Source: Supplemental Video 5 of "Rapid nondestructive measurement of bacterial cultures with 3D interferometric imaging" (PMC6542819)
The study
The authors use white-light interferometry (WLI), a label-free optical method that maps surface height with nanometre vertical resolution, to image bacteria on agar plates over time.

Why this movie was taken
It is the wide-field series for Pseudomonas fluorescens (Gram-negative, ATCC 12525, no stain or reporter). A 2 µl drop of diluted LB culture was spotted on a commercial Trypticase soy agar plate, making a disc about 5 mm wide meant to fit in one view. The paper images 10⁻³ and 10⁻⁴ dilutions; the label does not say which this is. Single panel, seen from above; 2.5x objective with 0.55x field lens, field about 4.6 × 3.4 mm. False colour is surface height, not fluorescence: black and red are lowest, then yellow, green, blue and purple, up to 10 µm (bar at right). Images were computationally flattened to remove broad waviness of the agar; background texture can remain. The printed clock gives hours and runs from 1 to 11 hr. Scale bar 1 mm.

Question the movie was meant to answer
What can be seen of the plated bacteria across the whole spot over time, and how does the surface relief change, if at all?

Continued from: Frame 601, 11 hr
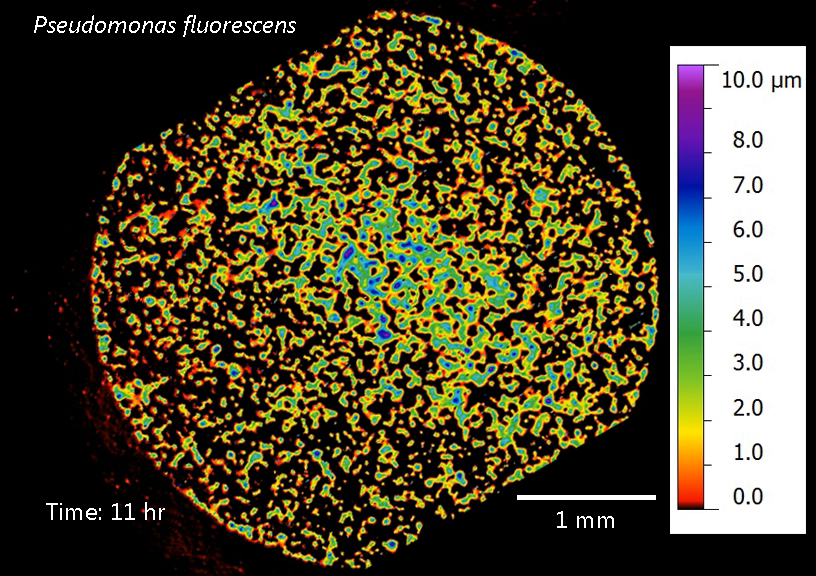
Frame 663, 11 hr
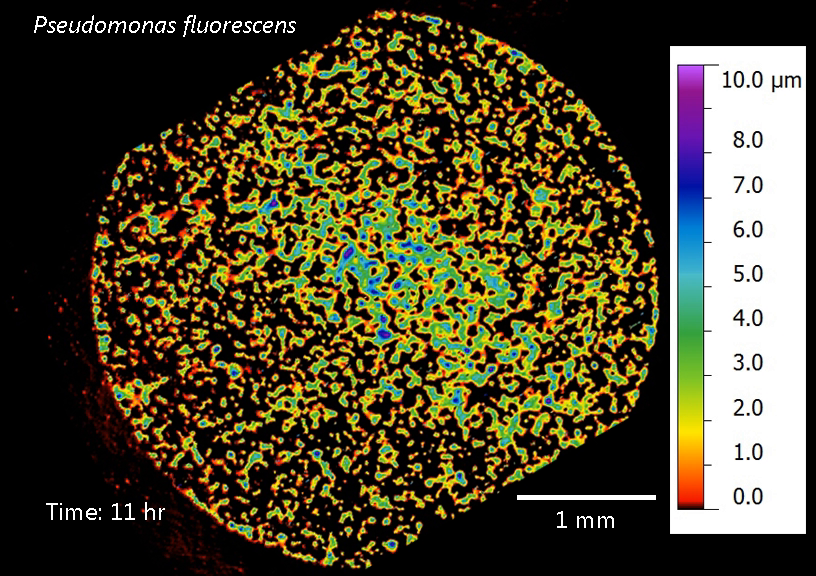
The *P. fluorescens* colonies show no change here: the clock stays at 11 hr and every patch keeps its shape and height, so this is again one held height map and does not mean growth has stopped.

The map does show how the drop laid out the community. Colonies on the curved contact line form only a narrow, broken row, mostly about 2-5 µm high, while the broadest, tallest patches lie near the centre. Evaporation therefore probably carried only some founders outward. Agar may have absorbed the liquid quickly enough to strand most cells in the interior, where close spacing later favoured merging and layering. The two straight margins are about 3.4 mm apart, matching the field's short side, which supports reading them as image limits.

By 11 hr the spot is still a perforated network rather than a continuous lawn, although low relief in the gaps could hide a thin cell film. Relief was still rising at the last new map. Whether division is slowing cannot be judged, because the apparent volume gain varies irregularly from hour to hour, probably with the flattening.

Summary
*Pseudomonas fluorescens* founders stranded on rich agar turn nutrients from the gel and oxygen from the air into stacked cells, so surface height reports accumulated biomass. Faint specks already present at 1 hr mark most of the later colonies. At the same sites relief rose modestly by 4 hr and to about 1 µm by 5 hr, within a disc that ended sharply at the drop's edge, while specks outside it did not rise. At 6 hr most clusters stood near 1 µm, about one cell layer. Over 7-8 hr they mainly widened, and neighbours joined into strands, most densely near the centre. Growth then turned increasingly upward: about 1.5-2 µm in merged strands at 9 hr, 2-3.5 µm with central patches of 4-5.5 µm at 10 hr, when strands linked across the disc, and central peaks of 7-9 µm at 11 hr. Adhesion, friction and crowding probably forced daughters into new layers. The curved rim thickened almost in place, and bare-looking gaps remained. No swarming was visible.

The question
The movie answers this clearly for colonies and partly for cells. Single founders are not recognisable as cells in the 1 hr map alone, but tracing colonies back shows that many of its specks were founders or tiny clusters, and that growth had probably begun by 4 hr. The population is plain from 5 hr, when discrete specks stop at the drop's edge. Relief then rises from about 1 µm at 5 hr to 7-9 µm peaks at 11 hr, while separate microcolonies (5-6 hr) become chains and strands (7-9 hr) and a perforated network (10-11 hr). Relief outside the disc does not grow, which argues against drying or baseline drift. Cell outlines, lag length and thin films remain unresolved. Flattening and blur make exact heights, volumes and growth rates uncertain, so slowing could not be detected.

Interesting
1. The centre leads in merging by 8 hr and clearly in height from 10 hr. Founders there are about a third denser than on the sparse side, and are confined as they merge; earlier growth there could add to this. The pattern is fairly certain, the cause is not. Test: vary founder density and track individual colonies at higher magnification.

2. Merged colonies thickened before gaps closed, while isolated ones stayed near 1.2 µm until 9 hr and still reached only about 2-3 µm at 11 hr. Crowding probably drives layering, yet many gaps persist, so adhesion or matrix may also resist sideways spreading. I am moderately sure, since blur lowers narrow peaks and a thin film could hide in the gaps. Test: compare adhesin or exopolysaccharide mutants and softer agar, checking gaps with fluorescent cells.

3. The colony boundary moved by no more than about 10-20 µm over 6-11 hr, although this species carries flagella. The agar may be too dry or stiff for swarming, or cells may remain sessile; another strain, Pf0-1, does not swarm unless a regulatory pathway that promotes swarming is activated (PMC11237744). I am confident of the slow edge, but not of the cause; swimming within colonies would be invisible here. Test: follow wild type and flagellar mutants on softer, wetter agar for longer.

